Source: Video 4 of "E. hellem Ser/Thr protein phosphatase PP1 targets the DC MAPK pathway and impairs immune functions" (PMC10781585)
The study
The authors infect wild-type C57BL/6 mice, or cultured dendritic cells (DCs), with E. hellem, an intracellular spore-forming parasite, and test DC functions such as phagocytosis, maturation, cytokine expression and T-cell priming.

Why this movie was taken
It belongs to the phagocytosis assay. DCs were isolated from E. hellem-infected or uninfected mice, and Staphylococcus aureus expressing green fluorescent protein was added to the culture (20 bacteria per DC in the figure legend). This is a closer view of the E. hellem-infected group; other videos show control DCs. A related caption says "pre-treated" DCs, so the exact infection route for this clip is not fully certain. Green is S. aureus; the grey image appears to be transmitted light. The related figure stains spores blue with calcofluor white, but no blue is evident in the two frames checked. Single panel, 20 frames; frame interval and total duration not given. Scale bar 2 µm.

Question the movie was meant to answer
Where are the green bacteria relative to these DCs, and what do the cells and their contents look like over time?

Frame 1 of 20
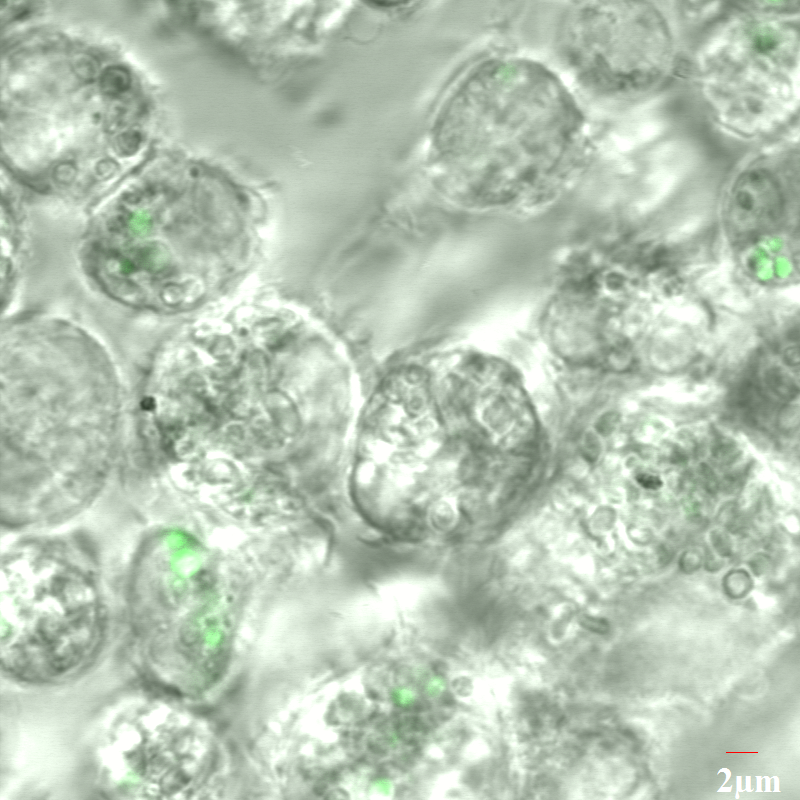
Dendritic cells are the immune system's samplers: they bind microbes, wrap membrane around them by actin-driven phagocytosis, and seal them into phagosomes that fuse with lysosomes. Peptides from the digested cargo are then shown to T cells. Here the DCs come from the E. hellem-exposed group and have been given GFP-expressing S. aureus, so the assay asks whether cells that met the parasite can still take up and process a second microbe.

Uptake seems to have already occurred, but unevenly. Several DCs hold GFP signal within their outlines, including one with a tight cluster of coccus-sized (about 1 µm) bodies, probably bacteria sharing a phagosome or packed closely together, and an elongated cell with several bright foci. Many neighbours show little or none in this plane. The DC in the close-up carries softer, dimmer patches among granules and vesicles on one side, away from a smoother region that may be its nucleus; these could be bacteria being degraded, GFP dimmed by acid, or simply cocci out of focus.

Most DCs are rounded and many are crowded with vacuoles. Some ring-like bodies near 2 µm could be phagosomes or E. hellem spores, which cannot be told apart here without a spore stain. A single plane also cannot prove that every bacterium is internal.

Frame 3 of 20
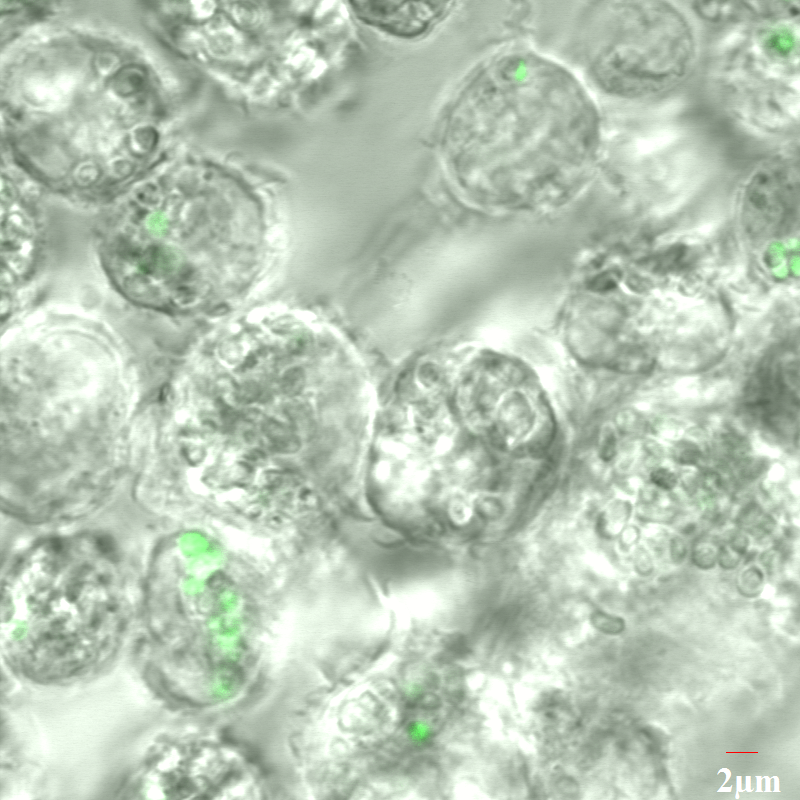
The DCs are probably being shown at a different depth here rather than taking up new bacteria. Cells all over the field change their optical section together: internal rings sharpen in some, while a dark particle at one DC's edge fades without visibly entering it. Drift or a deliberate focus step would both do this.

The new plane shows more of the cargo. In the elongated DC, GFP-S. aureus now forms a packed group at one end and a row of coccus-sized bodies down one side, which fits several phagosomes or one crowded, lobed compartment. A rounded DC that had only a faint haze now shows a compact focus just beneath its membrane, beside a vacuole, so some dim GFP was bacteria out of focus rather than degraded. The paired soft patches in the DC described earlier stay diffuse, leaving digestion or acid dimming possible there. Neighbouring vacuole-rich DCs remain almost GFP-free, so the bacterial load still differs strongly between cells.

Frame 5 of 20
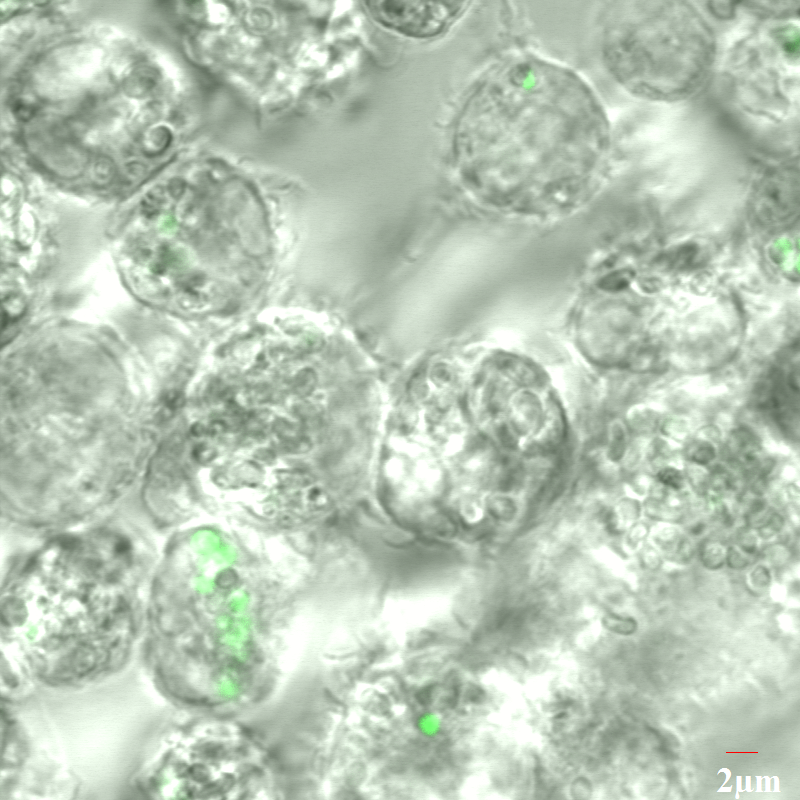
The DCs are holding their bacteria in place rather than taking up or shedding any. The cells slide slightly, mostly together, and each GFP-S. aureus group travels with its host: the elongated DC keeps its packed cluster and side row in the same order, and the rounded DC keeps its single focus under the membrane beside the same vacuole. Stable cargo fits bacteria sealed in phagosomes, although tightly bound surface cocci would also ride along.

Focus is still shifting, so fading needs care. One DC loses a dim focus while its brighter one persists as a round body, and the diffuse pair weakens slightly as the granules around it change too. Neither shows digestion.

Several DCs also carry cargo without GFP. One is crowded with oval or ring-like bodies of about 1.5–2 µm, and a similar oval body of roughly 2 by 1 µm lies outside the cells. Their size fits E. hellem spores, but vacuoles or debris remain possible.

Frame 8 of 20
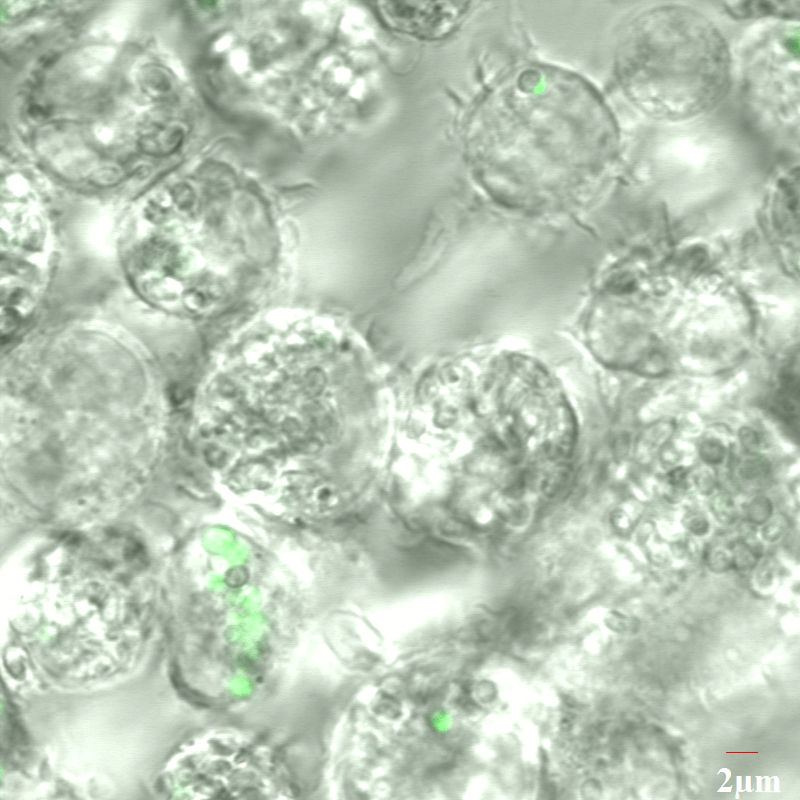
The DCs now show more of their surface sampling machinery: thin folds and spikes project from several cells. In other work, DC veils and filopodia like these are driven by actin and can capture particles. The rounded DC with one GFP focus carries short spikes around its edge. A slender projection beside the DC with the diffuse pair changes outline, and a loop of membrane comes into view near the elongated DC. Some of this may be real ruffling, but focus is still changing, and none of these folds is seen enclosing a bacterium.

The cargo stays put as the cells drift together. That drift carries the DC with the tight cluster of cocci out of the field, so its GFP is lost from view, not expelled or digested. The elongated DC keeps its *S. aureus* in the same order around a GFP-free round body. The rounded DC's focus still hugs the rim of a similar body, now sharply ringed and about 1.5 µm across, which could be a spore, a vacuole or a coccus without visible GFP. The diffuse pair dims further, especially the upper patch, while nearby bodies sharpen, so defocus remains as likely as GFP loss.

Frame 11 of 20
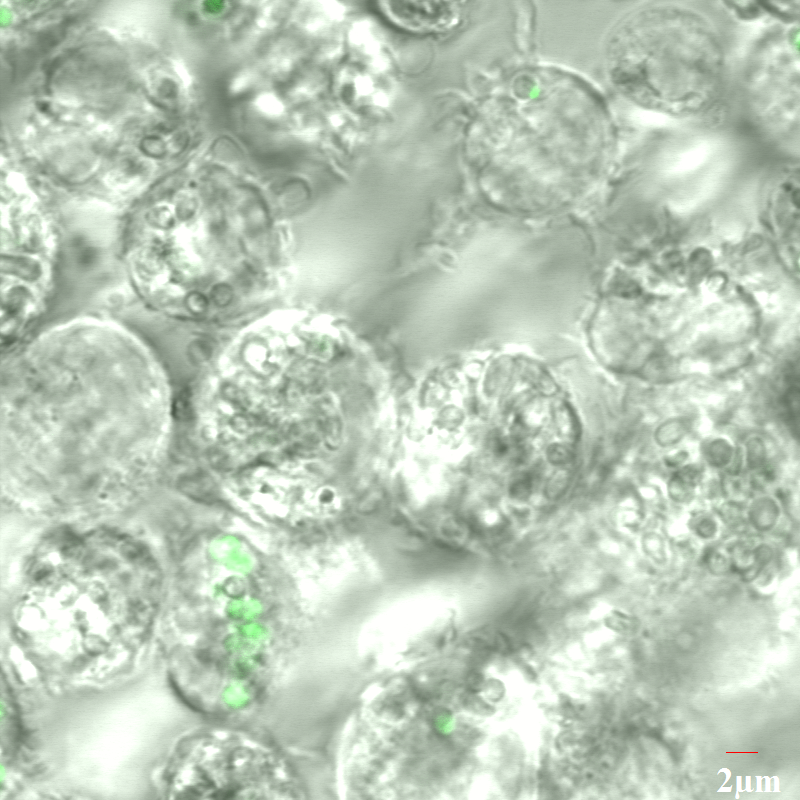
The heavily loaded DC still holds distinct, fluorescent *S. aureus* rather than diffuse digested material. Its side row now resolves into separate bodies of about 1-1.5 µm, matching single or closely paired cocci, and their order around the GFP-free round body is unchanged. The row brightens slightly while the packed group at the other end dims, which fits a shifting section through one stable crowd of bacteria, in one or several phagosomes. In other work, DC lysosomes are poor in proteases and preserve antigen (PMC2914042), whereas reports on mouse DC phagosomal pH range from acidic to alkaline (PMC6405516). In neutrophils, GFP in *S. aureus* is quenched by phagosomal oxidants (PMC9900177). The persistent signal therefore argues against strong quenching so far, but pH and oxidants were not measured.

The faint patches in two granular DCs have almost vanished, but vesicles in the same cells change too, so this probably reflects a new optical section rather than degradation. At the surface, the thin process standing on the single-focus DC, traceable since the early frames, now reads as a double-edged tube about 1 µm wide, so it is a lasting extension, while membrane folds elsewhere fade. The GFP-poor DC packed with ring-like bodies of 1.5-2 µm shows them more sharply, still compatible with spores or vacuoles.

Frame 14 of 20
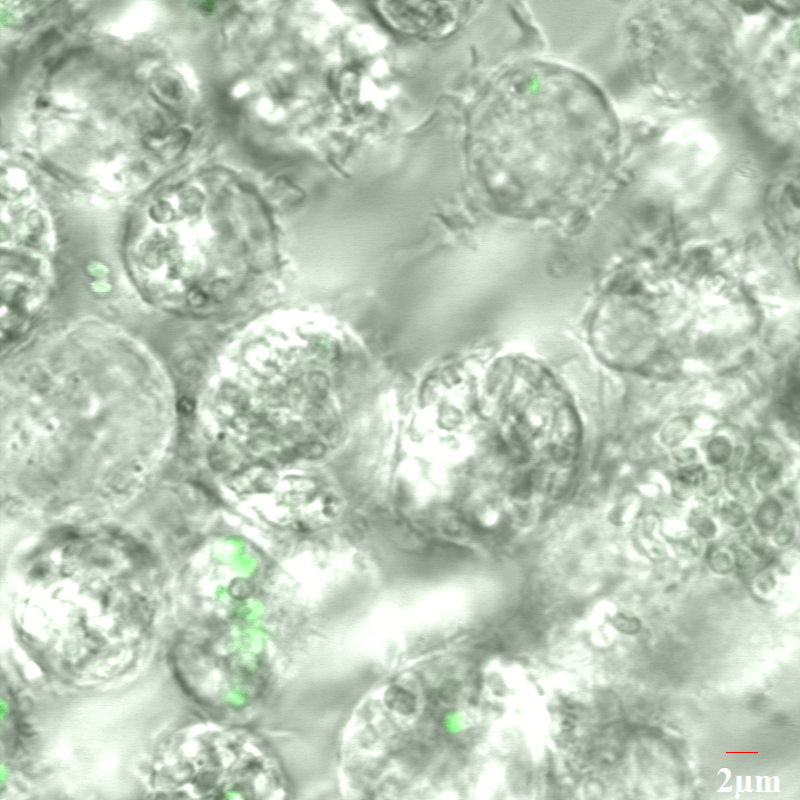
Not all of the *S. aureus* has been eaten: a small group of cocci now lies in the gap between DCs, about 1 µm from the DC that earlier held the diffuse GFP pair and now shows none. A blurred shadow in the gap gives way to hazy GFP and then to two bright bodies, shifting place from frame to frame while the surrounding DCs stay nearly still. *S. aureus* has no flagella, so the group is probably loose and tumbling in the fluid rather than expelled by a cell. Surplus bacteria are expected at 20 per DC. No membrane fold reaches them here, so proximity alone has not led to visible capture.

These free cocci offer a rough reference: bacteria inside the elongated DC look at least as bright, so their GFP is not obviously quenched, although differing focus limits the comparison. That DC keeps its cargo in order. Its side row and end focus weaken while the packed group at its other end brightens slightly and another DC gains a GFP focus, which fits a new section through stable cargo. The GFP-free oval body outside the cells is now sharper, about 1.5-2 µm long, and remains a plausible spore.

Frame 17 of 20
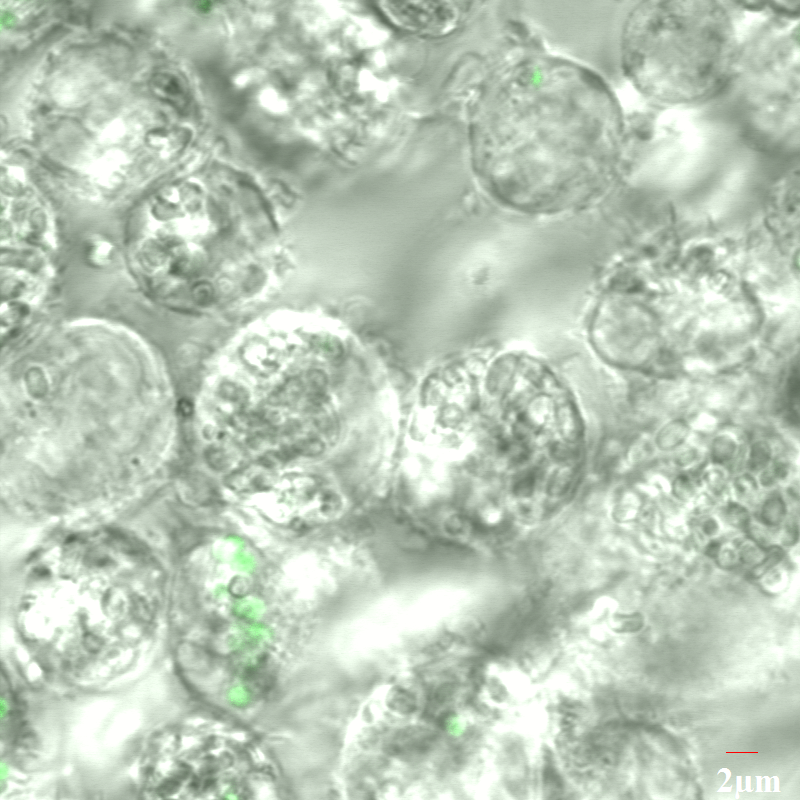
The bacteria outside the DCs move freely, while those inside the elongated DC stay where they are held. The cocci in the gap vanish, then return as two bright bodies, one of them close against the surface of the DC that earlier held the diffuse pair. By the next frame they have drawn together and moved off, so this brief approach is not followed by capture. Their light scattering is so bright in these frames that it hides GFP, so the weak signal does not mean they have lost it. The DC's vacuoles stay recognisable throughout, so focus alone is an unlikely explanation, and continued tumbling out of the plane and back fits better.

The elongated DC's cargo keeps both its order and nearly all of its signal over these frames, strengthening the case that these bacteria are confined, most likely in phagosomes.

A smooth, GFP-free DC now shows a sharply outlined oval body of about 2 by 1.4 µm. Its size suits an *E. hellem* spore, but it emerges as the section shifts, so recent uptake is not shown and a vacuole remains possible.

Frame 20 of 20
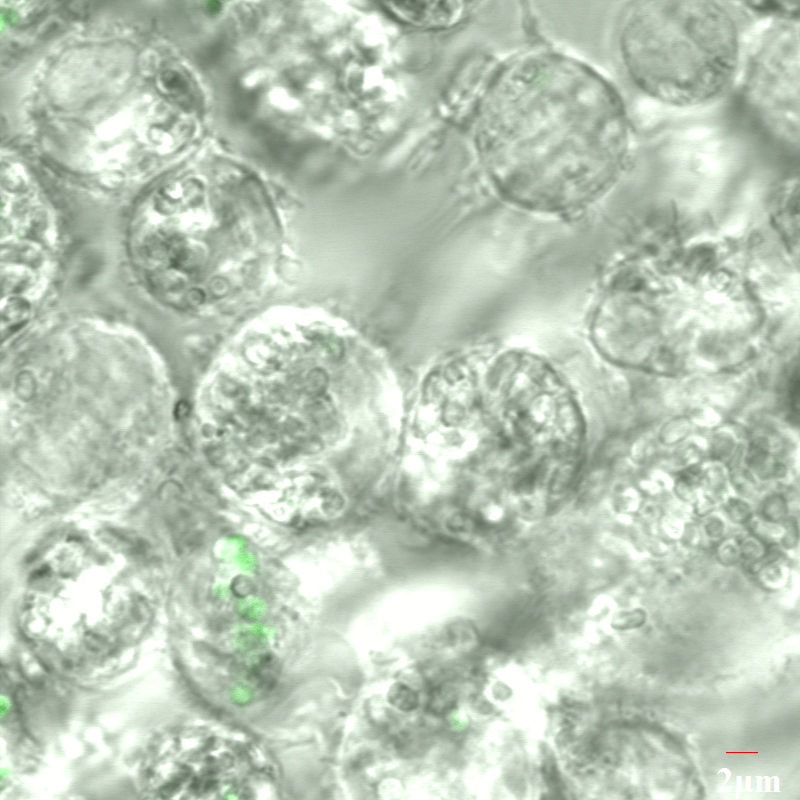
The DCs end the clip much as they began, holding earlier catches without visibly taking up more. In the elongated DC, *S. aureus* keeps the same order and stays fluorescent around the GFP-free ringed body. Its side row and end focus are dimmer, but the packed group is not, so this supports stable confinement, probably in phagosomes, with no visible breakdown over this clip.

The rounded DC's single focus fades almost completely, and another DC's focus weakens. Both cells' internal structures and borders change as well, so bacteria leaving the focal plane is likelier than digestion or acid quenching, with some bleaching probably added: free, unmoving clusters in the study's other clips also lose about a third or more of their GFP signal over 20 frames. The smooth DC's spore-like oval softens briefly and then shows its outline again, so it remains in place. A smooth round region, probably a nucleus, sharpens in a vesicle-rich DC beside a newly focused oval body.

The free cocci regain some GFP, darken and then blur from view beside recognisable vacuoles, consistent with continued tumbling and no capture. Membrane folds beside the rounded DC stand out as parallel bands, and its long surface process is still there, but neither encloses a bacterium. The clip shows uneven bacterial loads; judging the parasite's effect on uptake requires the control DCs.

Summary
Dendritic cells (DCs) sample microbes by wrapping membrane around them and sealing them into phagosomes, where cargo is digested for presentation to T cells. Times are frame numbers, because the interval is unknown. By frame 1, several DCs already carried GFP-*S. aureus*, while many neighbours showed little or none. One DC with a tight cluster of cocci slid out of the field by frame 8 as the cells drifted together by about 2.5 µm. From frame 3 to 20, the elongated DC kept a packed group and a side row of cocci in the same order. This fits bacteria held in phagosomes, and they stayed fluorescent without visible breakdown. A rounded DC showed one focus beneath its membrane in frames 3–17, which almost vanished by frame 20, probably by leaving the focal plane, with some bleaching. Cocci between DCs were clear in frame 14, came close against a DC's surface in frame 16, moved away by frame 17, and blurred by frame 20, probably tumbling in fluid. Folds and spikes came and went, partly with focus, but none enclosed a bacterium. The clip shows retention of earlier catches, not the act of uptake.

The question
The movie answers this partly. Most GFP-*S. aureus* lies within DC outlines: a tight cluster in one cell (frames 1–6), a group and row in the elongated DC (frames 3–20), and single foci in others (frames 5, 11 and 14). A few cocci lie outside (frame 14). The DCs are mostly rounded, often vacuole-rich, and sometimes crowded with ring-like bodies of 1.5–2 µm (frames 5–20). Cell contents stay largely stable, with many changes explained by shifting focus. A single plane without membrane or phagosome markers cannot prove that bacteria are internal, spores cannot be identified, and the parasite's effect on uptake cannot be judged from this clip alone.

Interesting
1. Ring-packed DCs carry little GFP, most clearly the one full of 1.5–2 µm bodies. Spore-filled DCs may take up fewer bacteria, or these may be vacuolated, dying cells. Confidence is low, as few cells are in view, and GFP-free rings also lie among bacteria in the study's Video 2, whose caption names no parasite. Calcofluor, a viability dye and per-cell counts of spores and bacteria would test this.

2. A GFP-free round body sits among the cocci in the elongated DC (frames 5–20), and another beside the rounded DC's focus (frames 5–12). One DC may hold spore and bacteria together, perhaps in one compartment. The repeated proximity is clear, but identity is uncertain: in the control clip, Video 1, round bodies without visible GFP are joined to GFP cocci, so these could be dark bacteria. Calcofluor with LAMP1 staining in z-stacks could settle it.

3. Bacteria in the elongated DC keep their GFP through frame 20. This may reflect weak phagosome acidification or a low output of the oxidants that quench GFP in *S. aureus* inside neutrophils (PMC9900177), but a short clip or an acid-tolerant GFP would look the same. Slow dimming would not show digestion either, since free clusters in the other clips lose about 35–40% of their signal over 20 frames. Confidence is low to moderate. Bacteria carrying a ratiometric pH dye, compared between infected and uninfected DCs over a known time, would test it.

